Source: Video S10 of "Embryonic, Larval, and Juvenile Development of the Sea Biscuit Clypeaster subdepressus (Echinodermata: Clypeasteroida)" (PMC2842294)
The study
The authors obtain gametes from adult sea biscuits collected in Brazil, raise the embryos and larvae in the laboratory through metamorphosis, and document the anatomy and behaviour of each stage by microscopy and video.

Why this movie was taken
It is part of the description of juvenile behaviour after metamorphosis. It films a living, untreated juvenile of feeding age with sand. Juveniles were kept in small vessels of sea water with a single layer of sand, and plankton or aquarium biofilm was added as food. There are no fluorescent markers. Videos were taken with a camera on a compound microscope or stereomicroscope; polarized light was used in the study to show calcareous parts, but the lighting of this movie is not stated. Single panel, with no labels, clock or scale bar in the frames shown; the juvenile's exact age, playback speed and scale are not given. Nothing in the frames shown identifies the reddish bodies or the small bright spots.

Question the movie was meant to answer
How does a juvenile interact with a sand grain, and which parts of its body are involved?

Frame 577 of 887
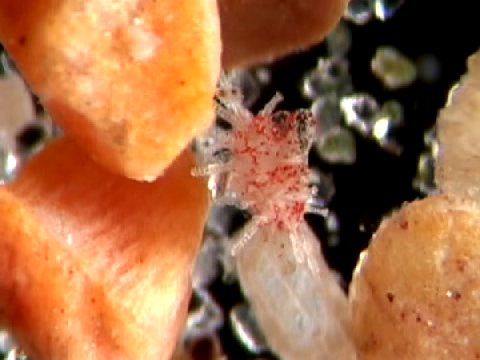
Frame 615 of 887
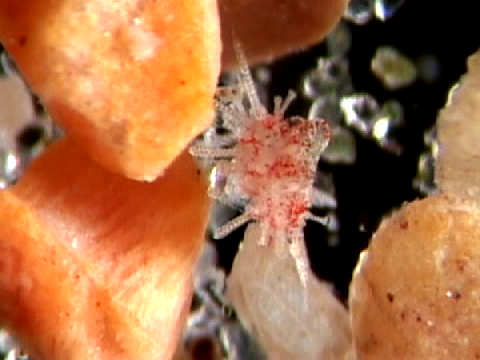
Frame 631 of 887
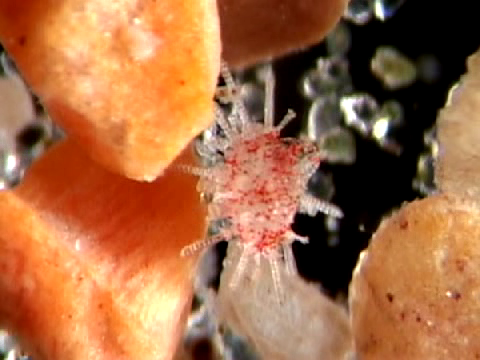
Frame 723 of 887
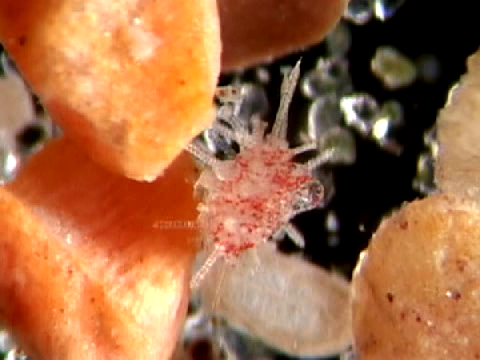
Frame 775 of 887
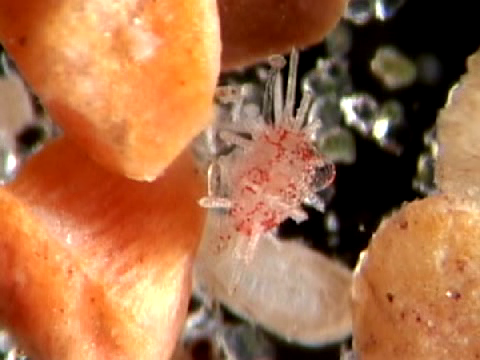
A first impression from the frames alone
Spine reset, body lift, then a stroke that turns a grain as large as the animal. Seen: at 577 the spines over the pale grain have swung toward open water with no grain movement. At 584 the body stands off the grain. By 609-615 the grain's near end has moved toward the lower angular grain, and by 723-735 the grain lies strongly oblique. My earlier notes record the grain moving ahead of the body at the onset. Inference: this order resembles a recovery stroke, unloading, then a power stroke, rather than random spine waving. Pads, probably tube feet, lie on the same grain, so the share of force is unresolved.

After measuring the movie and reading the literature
Young sea biscuit shoves a large sand grain
A young sea biscuit wedged among sand grains twists its body while a neighbouring grain about as large as itself turns the opposite way, but the proposed "spine reset, body lift, then stroke" order was found in none of 11 turns in that direction.

The juvenile is wedged between orange grains and a pale, elongated grain about as large as itself. Does it reset its spines, lift off, then turn the grain with a spine stroke?

The ordered sequence fails its count. Of 11 anticlockwise grain turns, one followed a body lift, and in that one the grain was already moving: lift with a still grain occurred in 0 of 11. The decisive mechanical tests, a side view and impaired spines or tube feet, cannot be run here.

The motion itself is real. Static grains stay within 0.4 degrees, whereas the pale grain turns about 20 degrees between 597 and 613 and roughly 50 degrees by 725, in several bouts. A second patch gives 14 degrees for the main turn, so sizes are approximate. A longer spine does appear over the nearly still grain by 573-577, but the lower body is already shifting at 569-573. During the supposed unloading, the grain turns 10.9 degrees the other way with spines still lying over it.

Two results favour the first reader. The grain's angle departs at 577, just before the body rises at 579. In the main turn the grain shifts nearly 30 pixels while the body centre moves 2-3, and the body follows later. But the body is turning 15 degrees at that time, and the hand-read spine tip appears to slip across the grain.

A simpler pattern fits better. Body and grain turned oppositely in 20 of 21 events; a different channel and patches gave 16 of 21, the failures being mostly small turns. Where both grain patches agree and exceed 2 degrees, it is 13 of 13, one with negligible body turn. Rotation rates correlate at -0.62, beyond a shift-null minimum of -0.27, or -0.50 with the alternative patches. Zero lag means the driver is not shown. I infer yaw and pushing in loose sand; passive slipping and tube-foot force remain open.

In Video S9, at labelled 3x speed, a large orange grain beside a juvenile turns through 35 degrees and shifts 97 pixels, while two control grains stay within 0.5 degrees; a third control patch varies by 5 degrees. The driver there is untested. Video S8 has no grain.

The paper describes S10 as handling a tiny grain; Figures 11 and 15 show no grain handling. The large grain's turn is not in the passages read, and eight searches found no close match. This is a small behavioural detail from one animal: real movement, unsupported stroke mechanism.

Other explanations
1. Passive release: the body hoists the grain during 577-599 and it slips back, about 20%. For: the grain shifts nearly 30 px while the body centre is nearly still. Against: later bouts carry it well past its starting angle. May act together with the best explanation.
2. Spine recovery, unloading, power stroke: about 5%. For: a spine is repositioned before the grain moves; grain translation precedes body translation in the main turn. Against: 0 of 11 turns show lift with a still grain; the first body shift precedes the grain (569-573 versus 577-583); the tip appears to slip. A selective spine or tube-foot impairment and a side view are needed and cannot be run here.
3. Tube feet as the main force: about 15%, overlapping with the best explanation. For: pads on the grain; the paper credits podia with handling small particles and locomotion. Untested: this view cannot divide force between podia and spines.
4. Drift or splicing: under 2%.

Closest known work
PMC2842294, the source paper, is the only paper opened. Same: this animal and movie, podia and peristome handling a tiny grain, locomotion among grains; also says adults re-cover the apex with sand by action of surrounding spines. Different: it does not describe or measure the large grain's turn. Left as new: only the measured body-grain counter-rotation in one animal.
PMC6972954 (abstract opening in search only, not opened): podia-generated motility of metamorphic juvenile sea urchins; no grain turning mentioned.
PMC10323246 (search only, not opened): tube-foot coordination in adult urchins.
Eight searches found no open paper on juvenile clypeasteroids turning large grains. The older sand-dollar literature is poorly covered, so this is weak evidence of absence.

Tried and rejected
Colour segmentation merged spines, grain and neighbours. An off-centre grain patch gave a lead-in rotation at 565-577 that recentring on the pale streak did not reproduce. Coarser tracking listed a 563-567 grain turn (+2.8 deg) that would precede the body shift; the alternative patch gives -0.8, so it is not counted as a reliable lead. Speed cross-correlation gave no useful lead-lag. In S9 the colour-based body mask jumped between objects, so the earlier body-to-grain area ratio is withdrawn; texture tracking of the grain replaces it. Grain size relative to the animal was judged by eye; spine angles were hand-read, so small spine-only motions are unresolved.

